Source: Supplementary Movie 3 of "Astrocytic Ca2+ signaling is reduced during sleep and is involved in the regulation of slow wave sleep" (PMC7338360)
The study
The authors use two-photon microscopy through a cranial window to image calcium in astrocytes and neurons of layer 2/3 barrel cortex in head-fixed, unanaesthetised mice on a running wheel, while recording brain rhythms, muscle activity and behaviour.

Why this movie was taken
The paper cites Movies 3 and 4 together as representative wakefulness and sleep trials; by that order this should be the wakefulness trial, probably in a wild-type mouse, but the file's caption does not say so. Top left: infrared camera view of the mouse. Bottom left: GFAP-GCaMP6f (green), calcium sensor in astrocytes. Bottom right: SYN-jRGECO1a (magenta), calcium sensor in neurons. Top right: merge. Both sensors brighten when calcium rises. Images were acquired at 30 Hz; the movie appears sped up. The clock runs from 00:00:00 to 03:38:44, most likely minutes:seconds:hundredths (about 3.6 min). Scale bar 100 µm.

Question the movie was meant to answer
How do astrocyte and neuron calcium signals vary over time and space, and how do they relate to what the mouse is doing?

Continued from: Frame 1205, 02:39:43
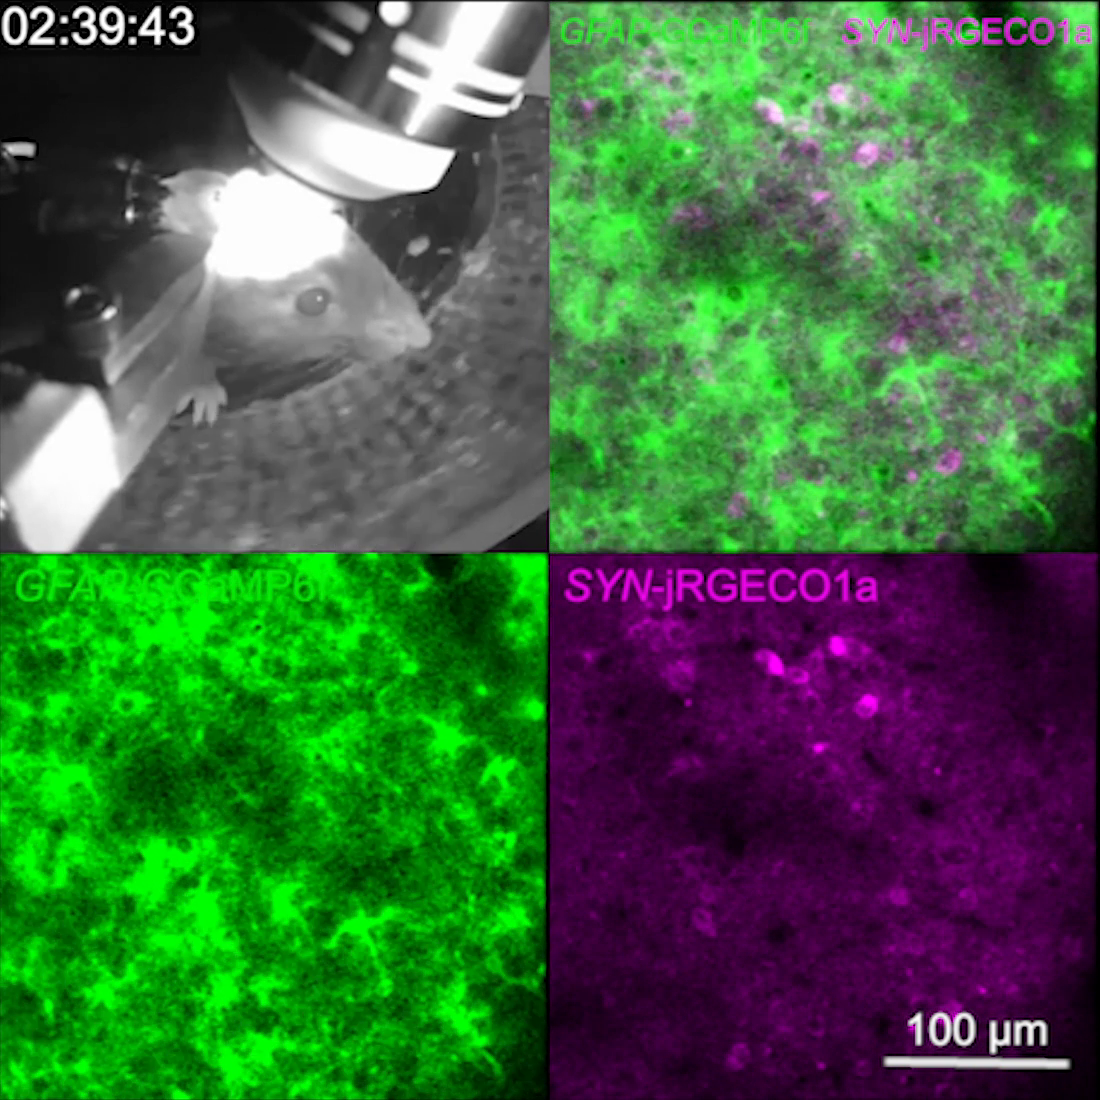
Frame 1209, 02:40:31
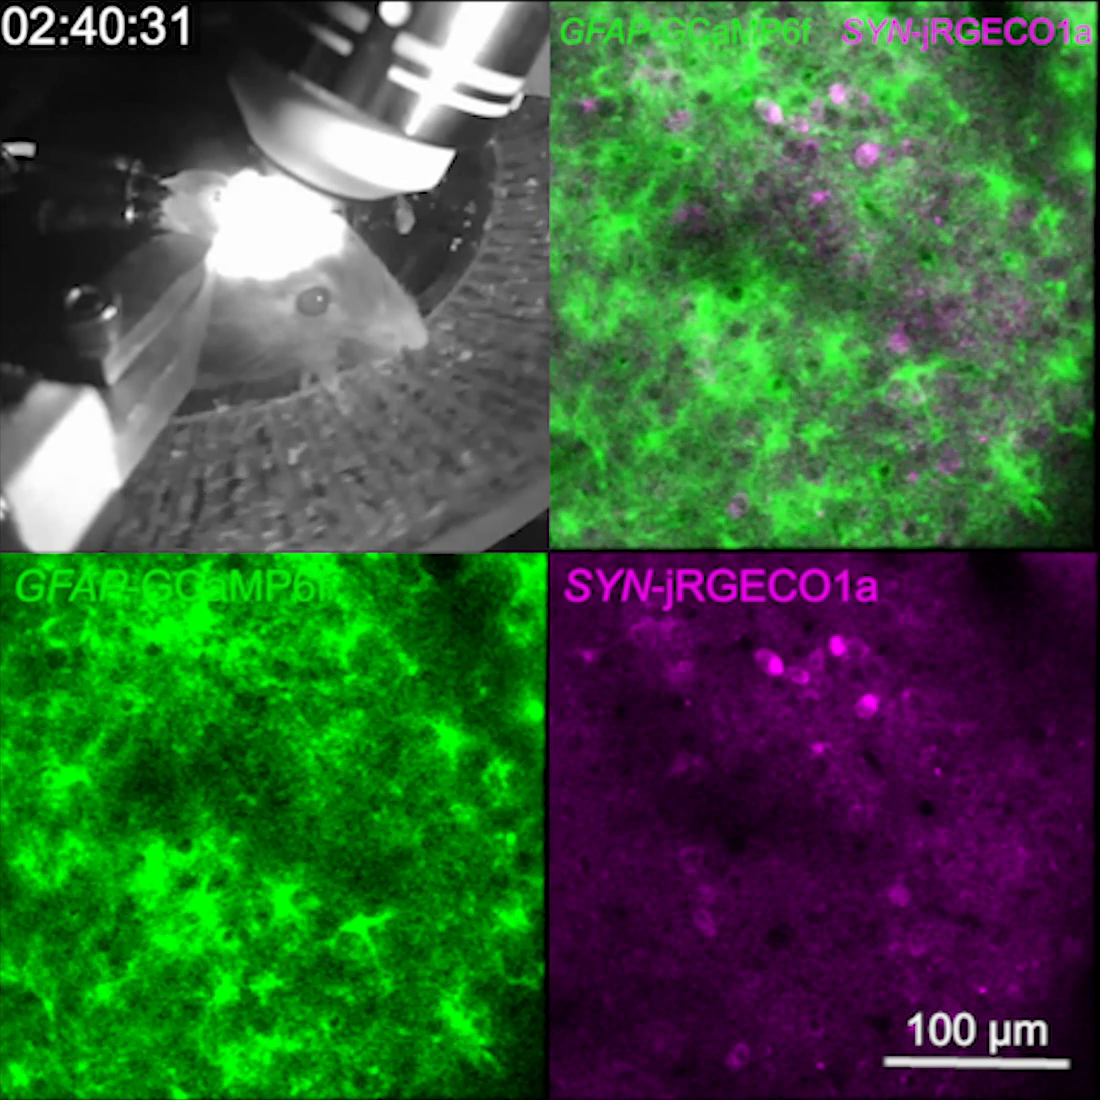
The astrocyte response is starting to ebb even though the mouse keeps running, so continued locomotion does not hold calcium at its peak. Over about 0.8 s, GCaMP6f falls modestly in the mesh around and below the neuronal cluster, and a dense patch beside the dim central zone shrinks to a smaller core. Astrocytes beyond that zone stay high, although their thick masses look more diffuse. This uneven decline fits falling IP3 or desensitising receptors, with pumps clearing calcium from each cell on its own schedule. Noradrenaline may also be waning, but the movie does not measure it.

The mouse lifts its planted forepaw and the wheel keeps turning. Neuropil jRGECO1a shows no new surge and the bright trio persists, while a ring-like soma far from it fades. The ring-like astrocyte profile that had seemed stable also blurs, so a small focal shift probably contributes, and I trust the broad decline more than the loss of any single profile.

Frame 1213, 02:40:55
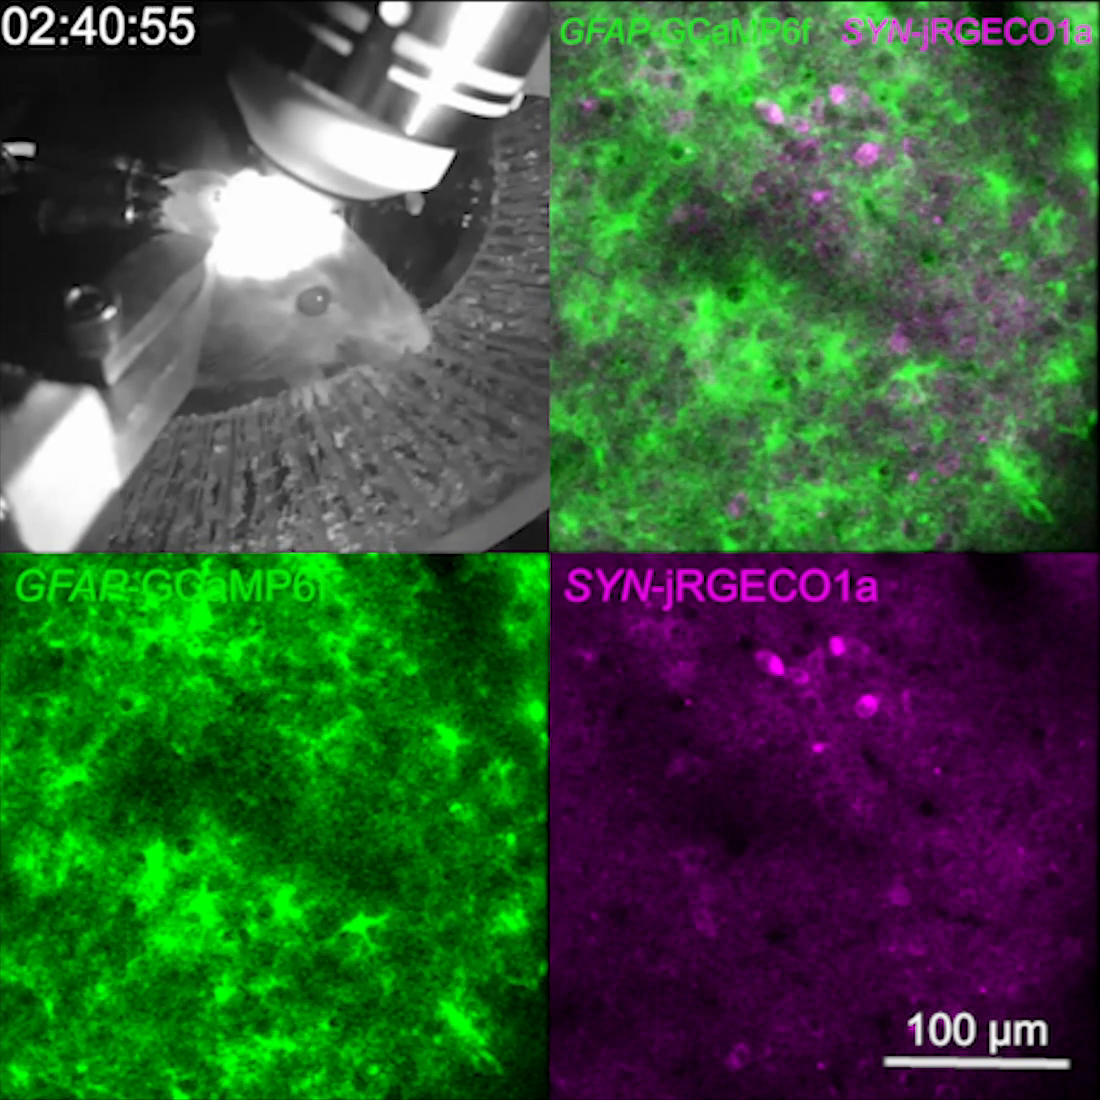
The astrocyte network keeps clearing calcium at an undiminished rate as the mouse slows or pauses. Over about 0.4 s GCaMP6f loses about 15% of its rise in the fine mesh and about 10% in the bright cores beyond the dim central zone, including a star-shaped astrocyte about 30 µm across, although the cores still stand out. Both compartments are therefore emptying. Fine processes have a large membrane surface for their volume and may clear slightly sooner than somata and thick branches, but the difference is small.

The blurred wheel becomes sharp and the lifted forepaw comes down to its surface. The fall neither quickens nor slows with this, as expected of a signal that runs down on its own schedule and not stroke by stroke with movement.

Neuropil jRGECO1a stays low, and a faint ring-like soma far from the bright trio fades. The lowest of the trio now looks partly ring-like, and a paired process at the field edge and a thin branched one in the centre sharpen in GCaMP6f. Focus has therefore probably shifted slightly, so I would not read these as new calcium events.

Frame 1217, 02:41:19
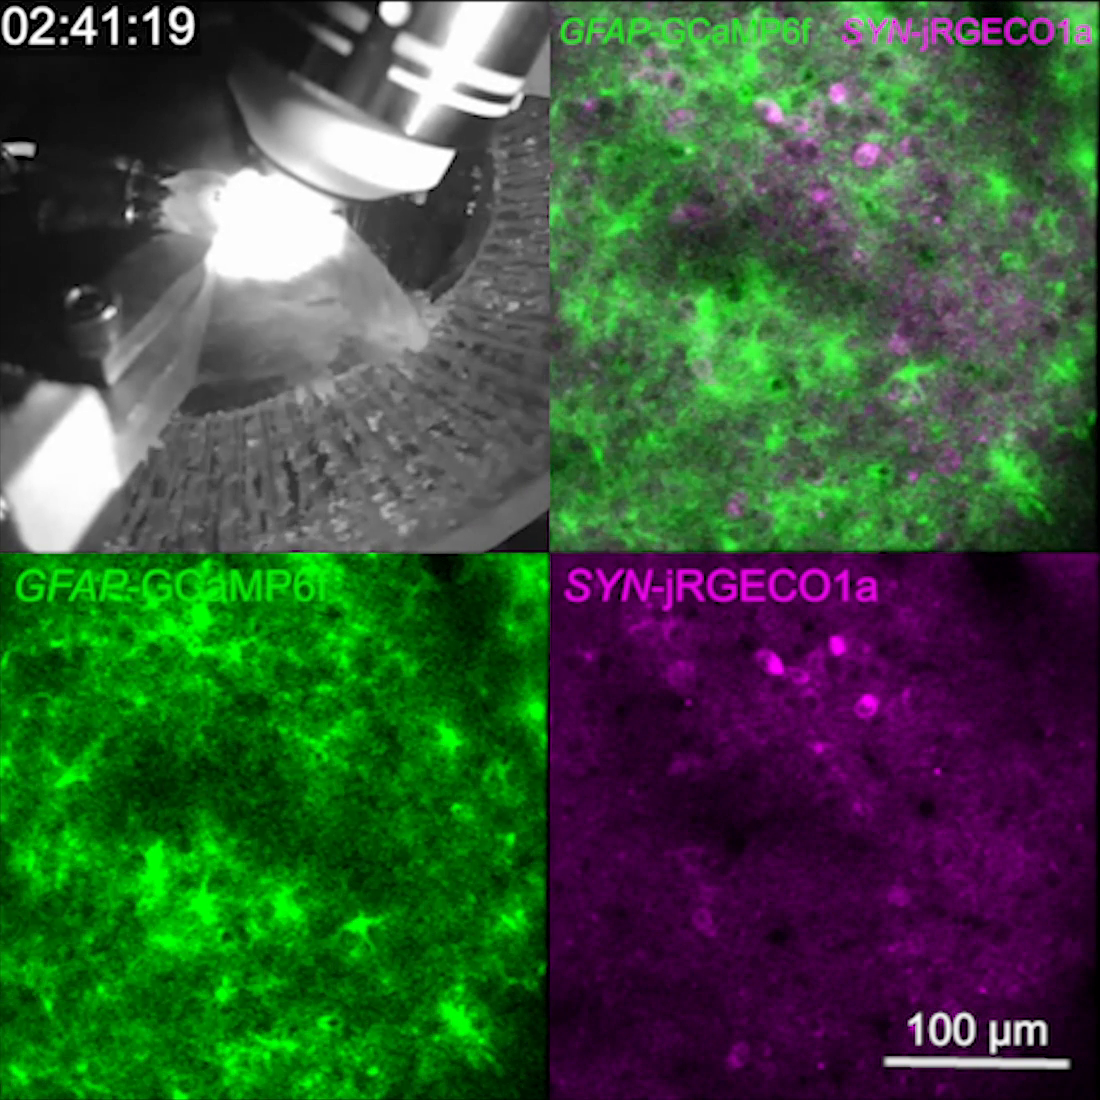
The astrocytes continue their calcium recovery at the same pace. Over 0.4 s, GCaMP6f loses a further tenth or so of its rise in both the fine mesh and the bright cores; the star-shaped astrocyte and neighbouring dense cores beyond the dim central zone still stand out because they began higher, not because they hold their calcium. This fits store release ending throughout each cell while pumps clear it, with the mesh only slightly ahead.

Focus has probably shifted again. The lowest bright neuron is now a clear ring around its nucleus, other ring-like somata appear without a neuropil jRGECO1a surge, and a small dark round profile beside one astrocyte core, perhaps a vessel, disappears. The paired process at the field edge blurs into a patch, supporting its earlier sharpening as a focus effect.

The wheel has moved on under the mouse, and its eye narrows to a slit, probably a blink or squint. With movement this recent, that is weak evidence for sleep, and neither cell population shows an abrupt matching response.

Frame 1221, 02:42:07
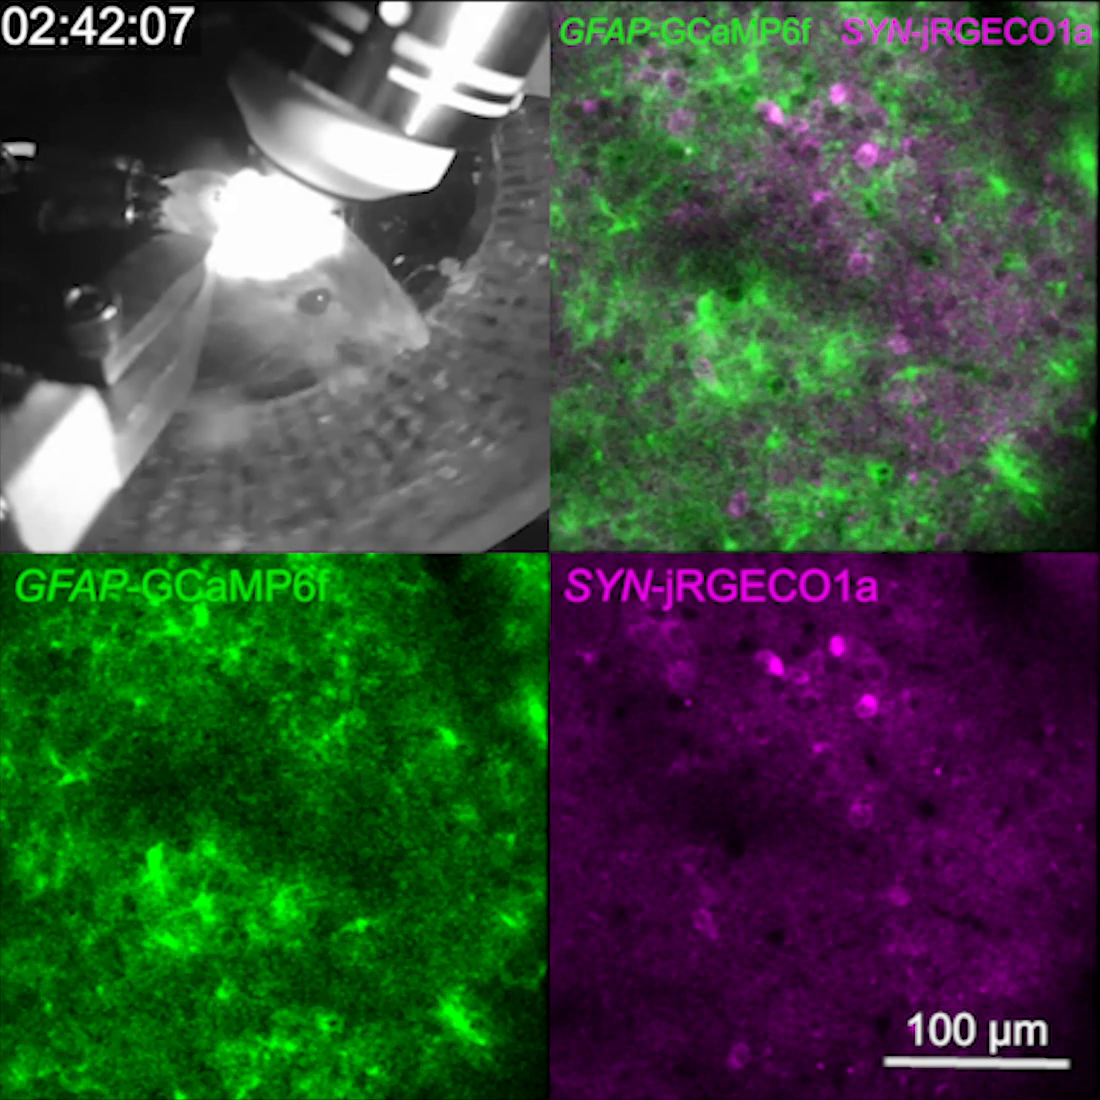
The astrocytes are now clearing calcium from their cores as well as from the fine mesh, even though the mouse is running. Over about 0.8 s GCaMP6f falls across most of the field, including the previously bright astrocytes on the neuronal cluster's side. The star-shaped astrocyte shrinks to a thin, faint process, while the dense masses beyond the dim central zone break into smaller patches. One large astrocyte near the field edge stays bright, so recovery remains uneven. This fits store release ending cell by cell while pumps outpace it, perhaps with IP3 receptors desensitised so that renewed movement cannot refill the cells.

The eye is open again by 161.7 s, so its brief disappearance was a blink or squint, not drowsiness; the wheel then blurs. Neuropil jRGECO1a shows no clear surge. The lowest bright neuron looks solid again and a ring-like soma below it sharpens, so focus has shifted and may exaggerate the star-shaped cell's loss, but it explains the broad GCaMP6f decline less well.

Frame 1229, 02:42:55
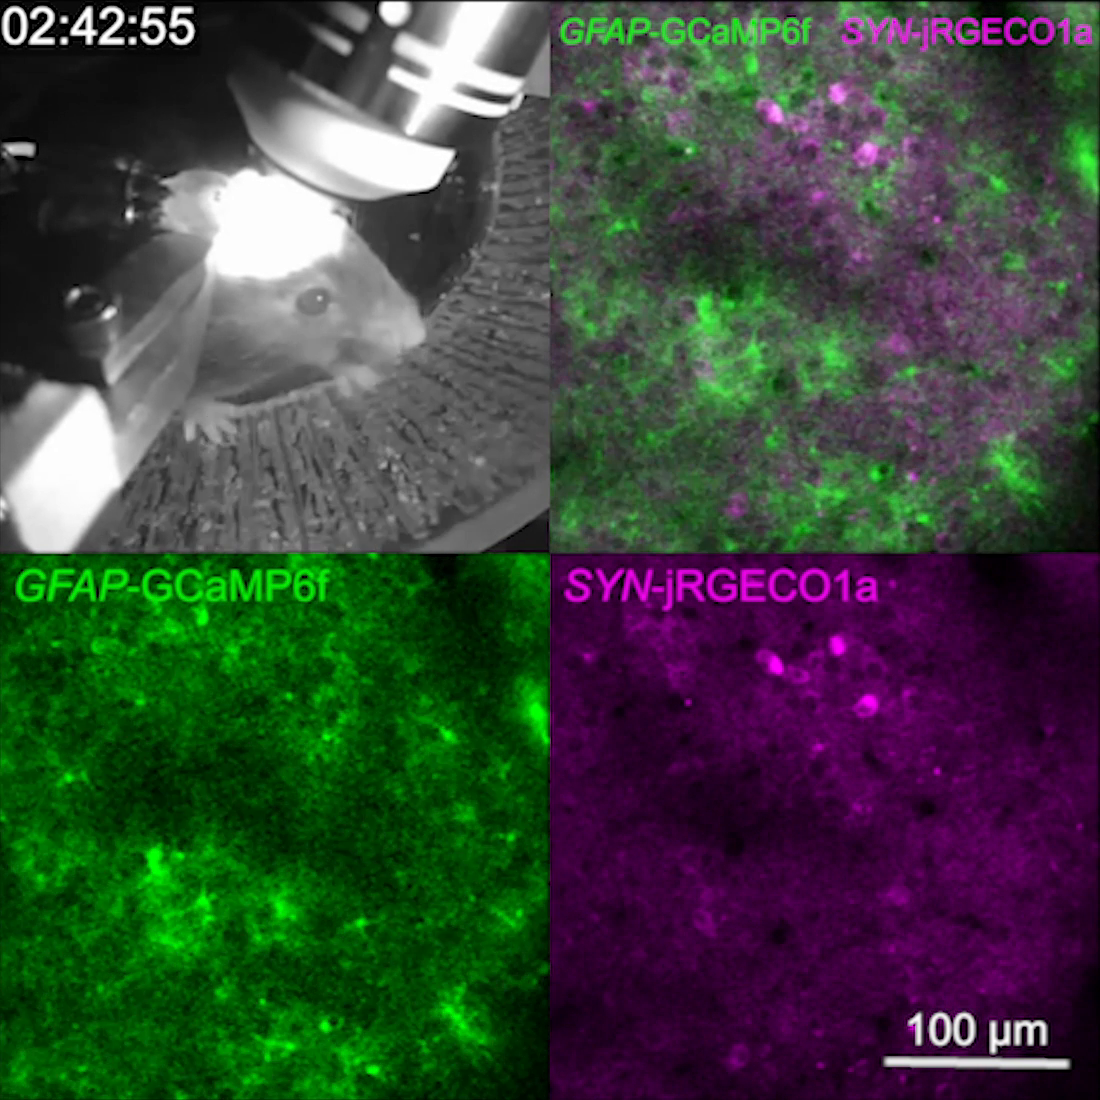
The astrocytes keep clearing calcium as the mouse brakes from running to a near stop, so the network response is now well past its peak. GCaMP6f falls steadily through the 0.8 s, by about a sixth of the remaining rise every 0.4 s, in the mesh and the bright cores alike. The patches beyond the dim central zone dim, and the branched process of the first responder shrinks. The large astrocyte near the field edge, which had held out, also loses its dense core and becomes more diffuse, while a patch at the very edge, which filled last, is still near its peak. Pumps are probably outpacing store release even in most late cells.

The wheel sharpens and the forepaws rest on it, with the eye open. The decline began during running and does not change pace at the stop, so stopping did not start it. Neuropil jRGECO1a hardly changes and the bright trio persists, so the GCaMP6f loss is mostly true clearance. Several ring-like somata fade, through less firing or a slight focal shift on stopping.

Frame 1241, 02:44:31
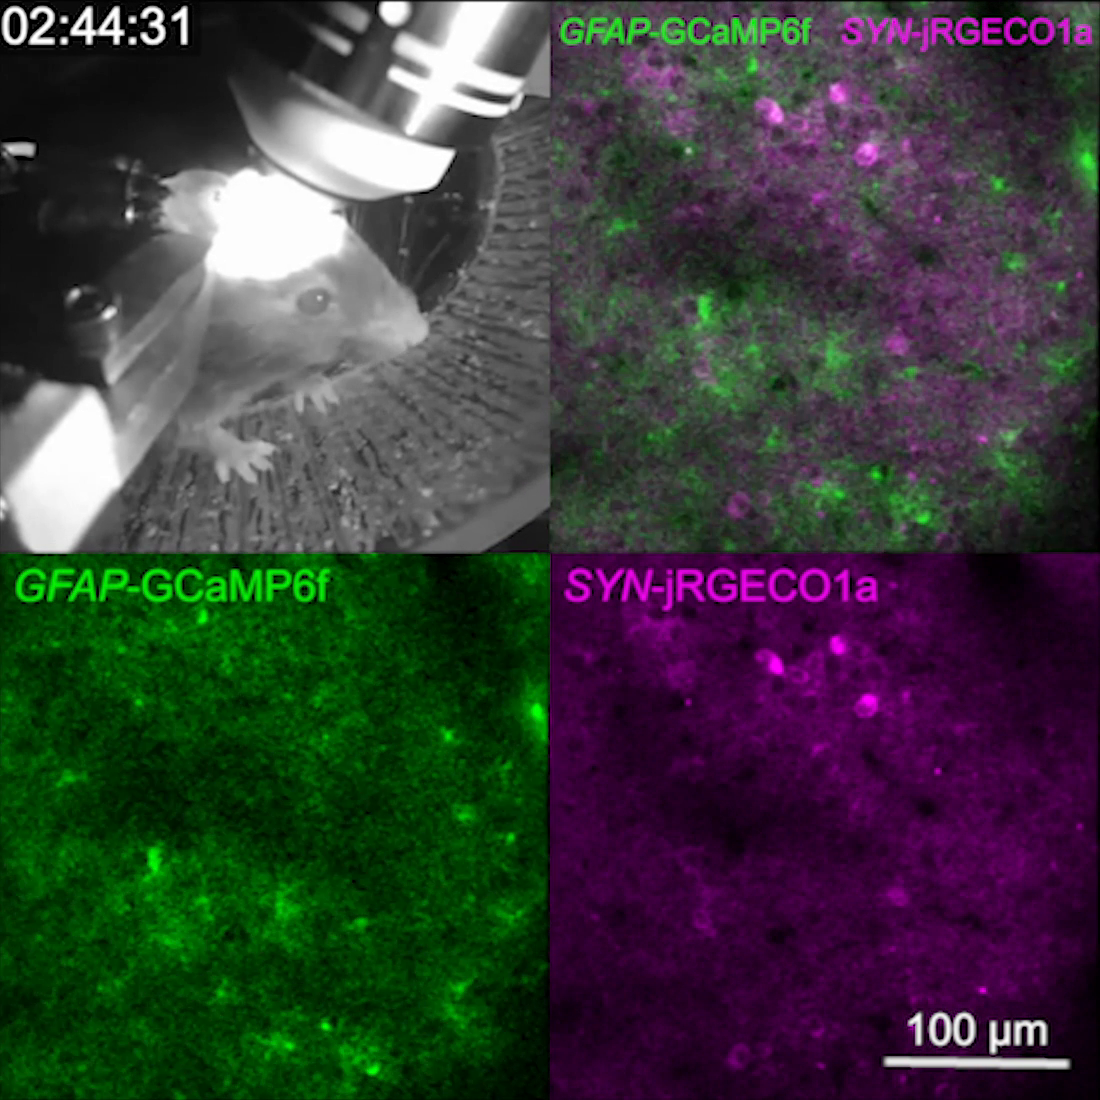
The astrocyte network is nearing the end of its response: over about 1.6 s calcium falls through both the fine mesh and the remaining cores, leaving mainly small compact spots. The loss begins at once, with about a quarter of the remaining rise gone in the first 0.4 s. The mesh around the neuronal cluster fades, the branched cell below the dim central zone dissolves into haze, and the large astrocyte near the field edge shrinks to a faint patch. The last cell to fill, at the very edge of the field, begins to empty only from about 163.5 s. Even late responders are therefore emptying, as expected if store release has largely stopped while pumps keep working.

The bright neuronal trio and several ring-like somata stay recognisable, and neuropil jRGECO1a changes little, which supports true calcium clearance over defocus.

The mouse remains awake, with its eye open, and keeps stepping so that the wheel turns in short jerks. This movement does not recruit the network again, consistent with refractory IP3 receptors, partly emptied stores or weaker noradrenaline drive; the movie cannot separate these.

